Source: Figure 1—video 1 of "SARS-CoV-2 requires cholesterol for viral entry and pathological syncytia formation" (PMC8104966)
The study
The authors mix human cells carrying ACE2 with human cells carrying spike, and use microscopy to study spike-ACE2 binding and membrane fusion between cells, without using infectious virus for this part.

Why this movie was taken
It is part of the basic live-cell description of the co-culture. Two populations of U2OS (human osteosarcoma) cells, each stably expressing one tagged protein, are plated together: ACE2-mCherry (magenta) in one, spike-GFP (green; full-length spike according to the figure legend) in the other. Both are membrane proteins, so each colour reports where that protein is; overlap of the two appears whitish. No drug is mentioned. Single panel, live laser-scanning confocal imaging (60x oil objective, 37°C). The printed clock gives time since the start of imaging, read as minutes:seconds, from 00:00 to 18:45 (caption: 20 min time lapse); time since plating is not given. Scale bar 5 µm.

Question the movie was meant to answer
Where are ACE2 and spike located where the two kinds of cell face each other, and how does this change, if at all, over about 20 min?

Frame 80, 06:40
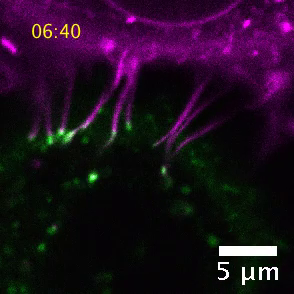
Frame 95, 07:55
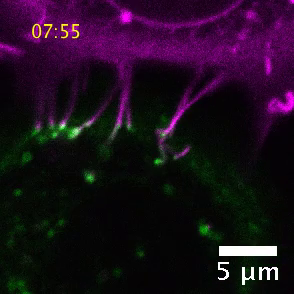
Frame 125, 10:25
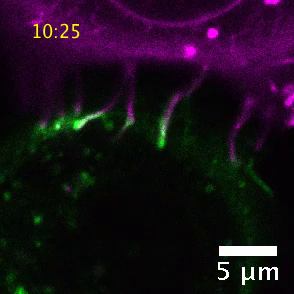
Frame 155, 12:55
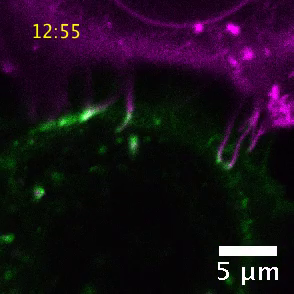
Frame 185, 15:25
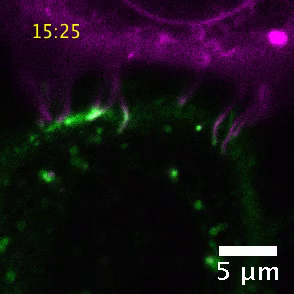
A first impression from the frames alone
The spike cell appears to bite off and internalise the spike-coated end of an ACE2 process (trogocytosis-like). Frames: the distal shaft becomes a mixed ACE2-spike rod (10:25). The shaft toward the ACE2 cell fades, the rod shortens and beads (11:15-12:05), and a compact body carrying both proteins then lies below the spike-cell margin (12:55-14:10). The 25 s steps are small enough to follow. Inference: the spike cell swallowed a fragment of receptor-bearing membrane. This reverses the usual direction, in which the ACE2 cell takes in spike, and would be an outcome of binding other than fusion. Simple unbinding would not carry ACE2 along. Scission is not resolved, and the shaft may have left the section.

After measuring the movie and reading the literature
Spike cell appears to keep an ACE2-process tip
In one event in one movie, the spike-coated end of a thin process from an ACE2 cell beads, parts from its fading shaft in the imaged plane and moves deeper into the outline of the spike cell still carrying ACE2, as if nipped off and kept, although neither cutting nor enclosure inside the cell could be tested.

The tests that would settle this claim cannot be run on these files: there is no z-stack to show cutting, no surface label to show enclosure, and no inhibitor or endosome marker for mechanism. The evidence is one followed event in one movie; the two other movies cannot test it, because their spike puncta look white even far from ACE2 cells.

What is seen is clear. A long ACE2 process ends in a branched foot where spike is concentrated. It becomes a rod with both proteins (10:25), swells, beads (11:15-12:30) and leaves a compact body carrying both proteins, which moves deeper into the spike-cell outline. ACE2 between body and shaft falls from 18 to 8 to 0 grey levels in three successive images, and the in-plane gap then reaches about 2 um by 13:45. Ordinary green puncta carry almost no ACE2-channel signal, so this is not bleed-through. The first reader's description is confirmed.

The interpretation is only partly supported, and several measurements went against it. The shaft did not simply vanish: it widened from 0.52 to as much as 0.75 um, faded, and a process from about the same place returned at 14:10, while a neighbouring process kept its width and brightness over the same break. Part of the fading is therefore defocus. The body lost 21% to 44% of its ACE2 signal depending on the measuring circle. One bead stayed behind, and another double-positive dot sat nearly still at the margin until the end, as a fragment left on the surface might. Step lengths do not distinguish inside from outside.

In favour, the break begins among beads beside the body, and the returned process ends bluntly about 3 um or more from the candidate bodies. ACE2-positive bodies were detected in the cytoplasm window in 30 of 46 images, starting with the first, but their origin was not seen. The ACE2 background in the spike cell stays near 5 levels, which speaks against fusion. I put detachment at about 70% and detachment with enclosure at about 45%.

The passages and eight figures viewed in the source do not report this; the text describes spike clusters retracting toward the ACE2 cell, the reverse direction. The nearest opened paper shows EphB and ephrinB both taken into one cell. What would be new is a spike cell keeping an ACE2 process tip without fusing. It is a plausible new case of a known kind, resting on one event.

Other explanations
1) Still tethered by an out-of-plane shaft: about 25%. For: shaft broadens, fades and a process returns at f170; single plane. Against: the returned process ends bluntly in the section, away from the bodies; the break starts at the beads. 2) Fragment torn off and left on the spike-cell surface, not internalised: about 25%. For: processes overlie the spike-cell outline; a double-positive dot stays at the margin; the paper shows extracellular spike deposits, although ACE2 is not prominent in those panels and they are not on spike cells. Against: inward steps of up to 1.35 um per 25 s. The step test does not discriminate, because nearest-neighbour distances of ordinary puncta (median 1.04 um, n=141) mix motion with mismatching. 3) An unrelated older ACE2+ vesicle crossing the tip: about 5%; for, such bodies pre-exist; against, continuity from rod to beads at f130-150. 4) Bleed, codec or saturation: under 3%. 5) Local fusion pore: disfavoured; the ACE2-channel background in the spike cell stays near 5 and the cells are unfused at 18:45.

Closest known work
Nearest opened: PMC5836524 (passages): EphB2/ephrinB1 co-cultures, where both transmembrane partners are trans-endocytosed into one cell, with clathrin and Eps15R. Same: two membrane proteins from two cells enter one cell after contact. Different: no viral glycoprotein, no severed process. PMC10507024 (passages): spike-ACE2 super-clusters at synapse-like contacts leading to fusion; no transfer to spike cells in the passages. PMC12563039 (passages): ACE2 cells take S1-RBD from a bilayer, the opposite direction. PMC8104966 (source, passages). Abstract only: PMC11031382 (macrophage nanoprotrusions deposit receptor patches on T cells by trogocytosis), PMC9353388 (ACE2 moved by exosomes). Left as new, if real: the spike side keeping the ACE2-bearing process tip without fusion. No direct match in my 9 searches of titles and abstracts.

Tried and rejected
Shaft paths after f150 rerouted through the neighbouring process and were not used. The colour ratio in videos 2 and 3 failed: distant control spike cells are equally white. Puncta step lengths do not separate inside from outside. The 21% ACE2 loss in my first draft depended on aperture; wider circles give up to 44%. Shaft fading as evidence of scission was weakened by the width and return test. Counting further uptake events was dropped because no other birth was followed. Tracking after f165 is ambiguous.

